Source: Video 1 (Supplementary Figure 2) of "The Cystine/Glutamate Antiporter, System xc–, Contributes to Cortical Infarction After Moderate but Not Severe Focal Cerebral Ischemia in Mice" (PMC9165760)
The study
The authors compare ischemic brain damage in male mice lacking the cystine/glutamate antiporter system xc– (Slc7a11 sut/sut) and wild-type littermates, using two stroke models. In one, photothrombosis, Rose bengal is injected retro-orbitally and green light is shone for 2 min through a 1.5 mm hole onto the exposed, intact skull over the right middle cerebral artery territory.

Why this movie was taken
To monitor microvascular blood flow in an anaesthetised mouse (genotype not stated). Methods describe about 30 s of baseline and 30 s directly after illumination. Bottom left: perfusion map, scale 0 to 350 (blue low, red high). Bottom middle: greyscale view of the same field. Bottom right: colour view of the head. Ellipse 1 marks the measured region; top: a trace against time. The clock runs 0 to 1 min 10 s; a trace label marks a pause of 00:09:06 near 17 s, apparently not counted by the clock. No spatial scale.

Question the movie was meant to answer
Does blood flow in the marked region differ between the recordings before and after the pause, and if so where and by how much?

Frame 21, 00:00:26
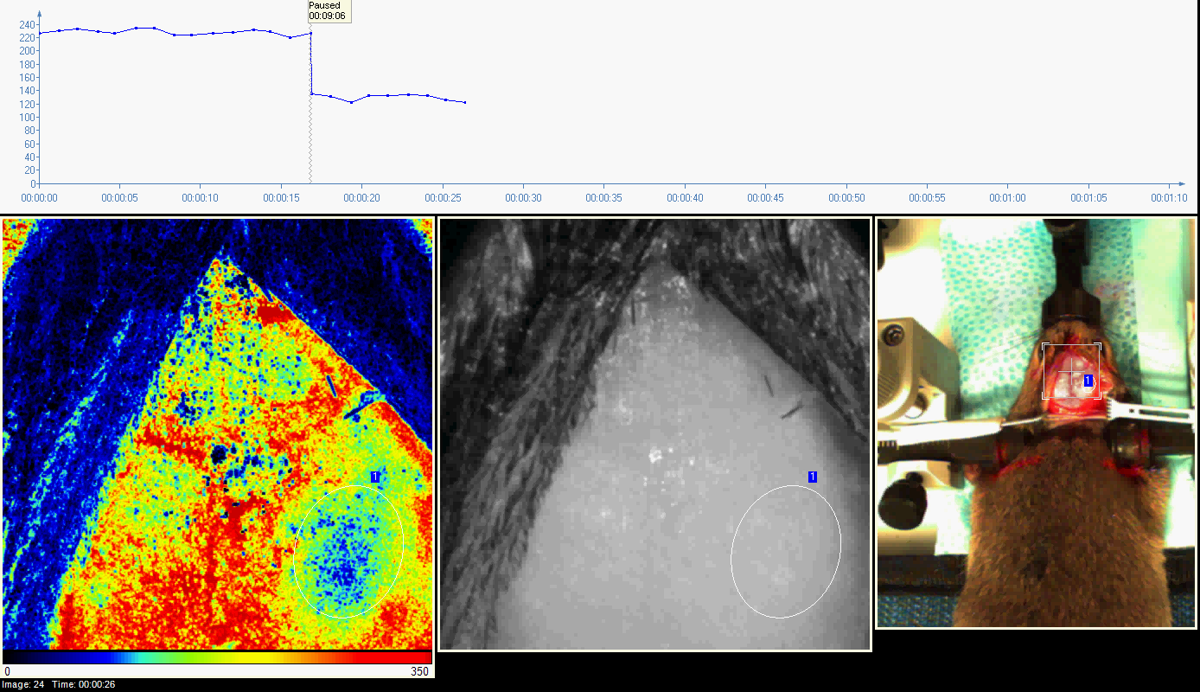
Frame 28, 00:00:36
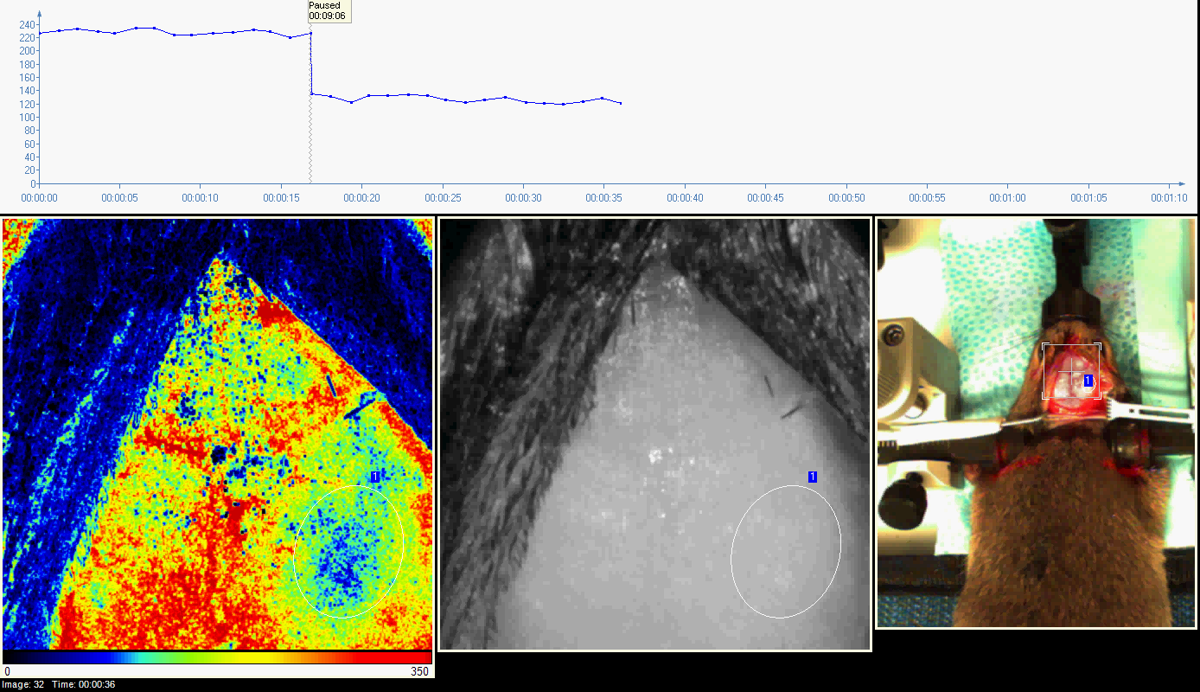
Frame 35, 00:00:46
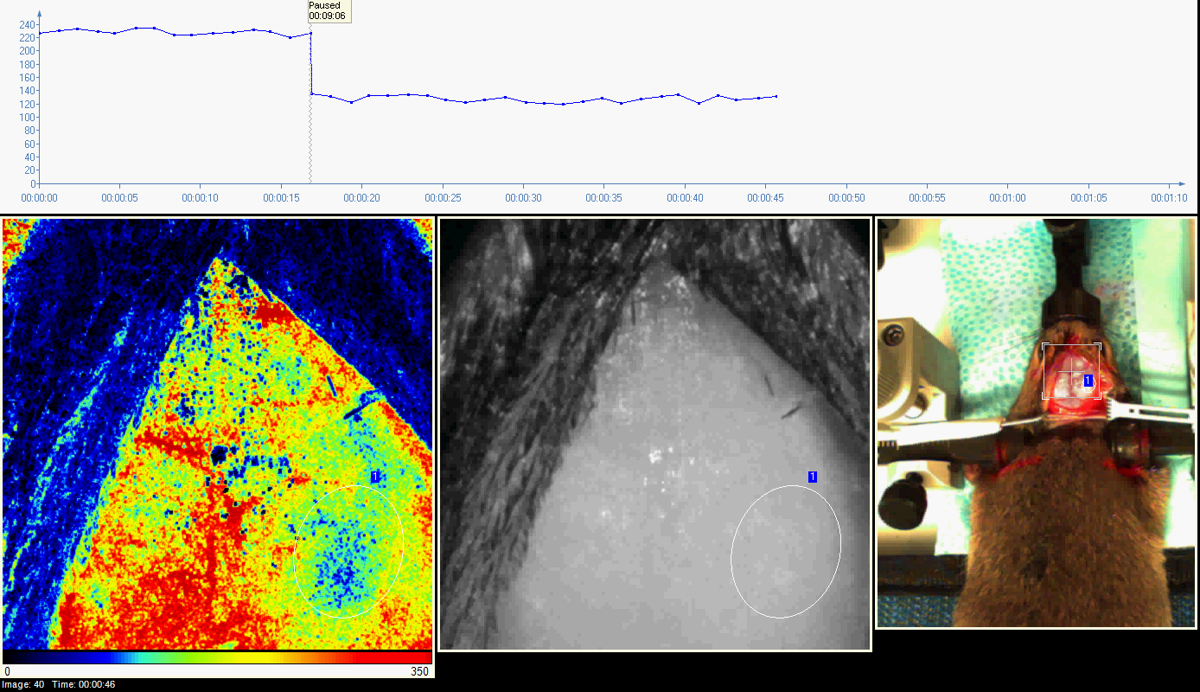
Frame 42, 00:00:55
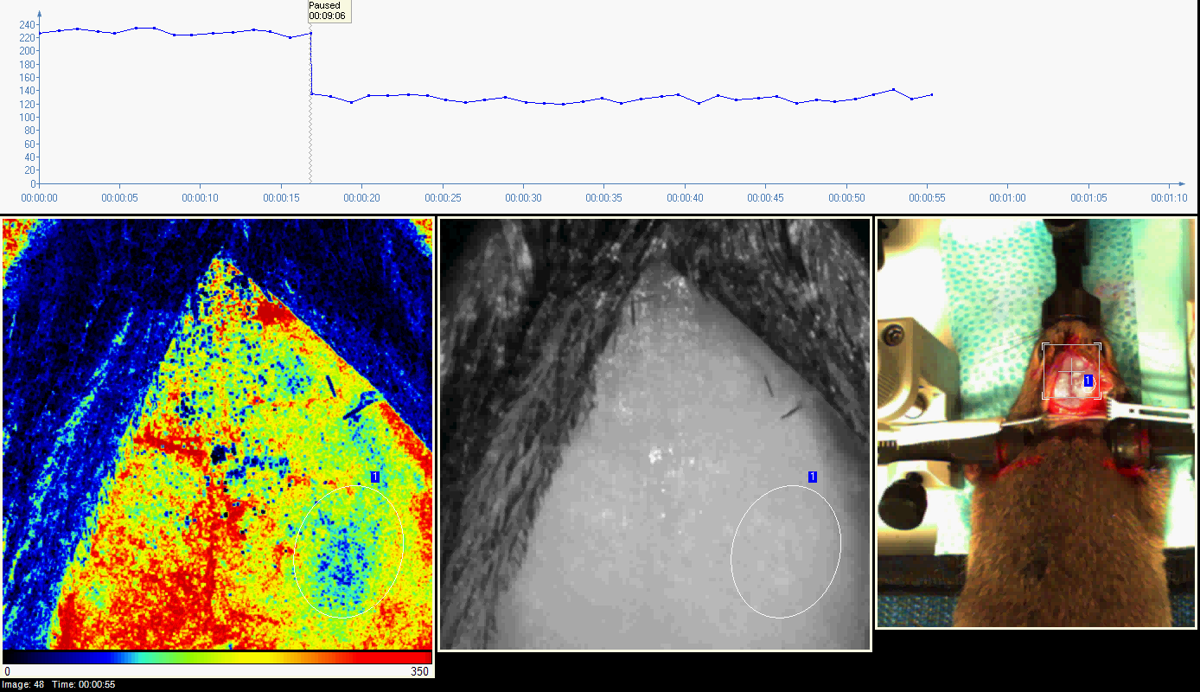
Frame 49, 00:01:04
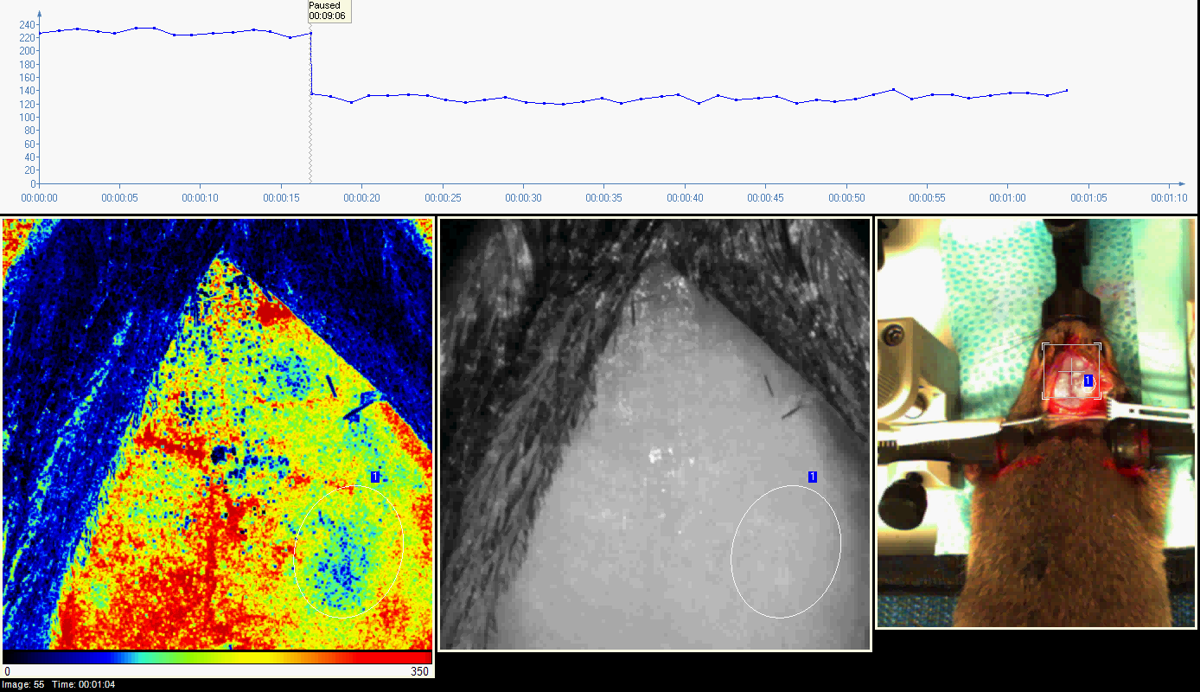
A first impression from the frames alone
A wave of hypoperfusion travels out of the photothrombotic lesion into well-supplied cortex. Seen: from about 23 s the cortex just outside the ellipse dims. The dim zone then extends forward and medially until 70 s, while the low-flow core stays in place and the left hemisphere keeps its flow. The notes measure a near-constant 1.3 to 1.5 ellipse lengths per minute. Nothing similar occurs in the baseline. Known: spreading depolarization leaves ischemic edges at millimetres per minute and can constrict arterioles. Inference: this is such a wave, caught by chance and not mentioned in the background. Other explanations are stepwise loss of collateral pressure or thrombosis extending along vessels. The absolute speed rests on assuming a core width of about 1.5 mm.

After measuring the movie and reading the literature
A slow low-flow wave leaves a fresh stroke
In one video of one mouse, filmed minutes after a small clot-induced stroke, a front of reduced blood flow crept from the stroke's front, inner and rear edges across the same side of the brain at roughly a few millimetres per minute, and the source paper does not mention it.

No electrical, potassium or calcium signal was recorded, so the cause of what follows is inferred. It is one wave in one mouse, with no second movie to test.

When recording resumes after the 9-minute pause, flow in the ellipse has fallen by about 40%. That is what the movie was made to show. A second event then unfolds outside the ellipse.

From about 25 s on the clock, cortex at the lesion's front and medial edge loses flow, and the boundary moves outward almost to the end. Forward it covers about 150 pixels in 38 s. Arrival follows distance: rank correlation is 0.96 over 79 blocks, at most 0.40 in 5,000 shuffles. All 13 fitted sectors from back-medial through medial to front move outward at 1.9 to 3.6 px/s. The detector finds nothing on the left and 0.04% of pixels in baseline, and it reports an artificial simultaneous fall as simultaneous. Flow settles about 22% lower behind the front; the core does not deepen. The greyscale image brightens with the front in 103 of 118 right-hemisphere blocks, against 7 of 71 on the left.

Several measurements narrow the claim. The speed is not constant: the front slows in 17 of 17 sectors. The lateral side shows little or no wave, three back-lateral sectors are slow, and one rear sector falls almost at once. Vessel-like pixels fall about 3 s before their neighbours (all).

A spreading depolarization leaving the ischaemic core explains most of this: ordered outward spread, one hemisphere, and timing (median 5.6 min in rat photothrombosis; 300 s in mouse). Against it, the rat onset event raised flow. Loss of collateral pressure does not predict 40 s of ordered arrival; clot extension is unlikely but not excluded, since vessels are poorly resolved. Without a scale bar, speed is about 1.5 to 4 mm/min, overlapping the 2 to 5 mm/min stated for these waves.

The paper does not report it. Figures 1 and 2, the schema and the supplementary legends show no wave, and the text mentions such depolarizations only as background.

The nearest opened paper, PMC6062776, already shows a depolarization with a flow fall under speckle imaging in mouse photothrombosis. What is left is a clearly mapped, unreported instance. Whether these recordings contain more waves, or differ by genotype, is untested.

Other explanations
1. Stepwise loss of collateral pressure or a feeding artery: about 0.06. It predicts near-simultaneous falls by territory. Against: 40 s of ordered arrival; the same detector reports a simultaneous fall as simultaneous. For: one rear sector fell almost at once, and some patches were already low when recording resumed.
2. Thrombosis extending along vessels: about 0.06. For: vessel-like pixels lead by about 2.9 s and the front slows. Against: that lead is small beside 40 s; residual arrival is unrelated to baseline flow, rho -0.05; arcs are smooth; the fall is about 22%, not a stop. Vessels are poorly resolved through skull, so it is not excluded.
3. Artefact (drift, lighting, drying, display scaling): about 0.02. Against: drift at most 0.1 px, no fall on left or in baseline, unchanged after left normalisation.
4. Systemic pressure fall: about 0.01. Against: left flow steady.
Ordinary mouse response to spreading depolarization or abnormal 'spreading ischaemia': cannot be told from this record.

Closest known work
NEAREST, opened: PMC6062776: mouse photothrombosis with laser speckle; a propagating ischaemia-induced depolarization at about 300 s with sharp falls in flow and oxygen. Same: model class, method, delay, sign. Differs: single targeted arteriole, flow reported in a few regions. Left as new: only this instance, a mapped front leaving a disc lesion through intact skull, in a system xc- study that did not report it.
PMC7812510 (opened): rat photothrombosis; onset depolarizations leave the thrombotic core, median 5.6 min. Differs: rat, electrodes, hyperaemic onset response.
PMC9012276 (opened): mouse stroke with speckle flowmetry; gives 2-5 mm/min. Differs: CADASIL mutants, artery occlusion.
PMC5997957 (opened; abstract): spreading depression after thrombosis of a small cortical vein in mouse.
PMC10454766 (opened; only methods passages found).
PMC11363115 (abstract only): interfering with system xc- delays anoxic depolarization.
Shin 2006 and Nakamura 2010 were seen only as citations in PMC6062776; PMC2892938 and PMC4351476 are not in the open collection.

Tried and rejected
Drift, duplicate frames, lighting and saturation as causes: rejected. Global flow change: rejected by left normalisation. Simultaneous fall: rejected by a synthetic control. Vessel-guided spread: baseline-flow residual null, but local contrast gave a 2.9 s lead of vessel-like pixels, so it is weakened, not excluded. Constant speed: rejected, slower outward in 17 of 17 sectors. Hyperaemic crest ahead of the front: not found in ring averages. Step-fit arrival times bunch at a few frames, so threshold crossing was used. First core profiles had invalid pixels from the drawn ellipse and were recomputed. Electrical or ionic test: cannot be run.

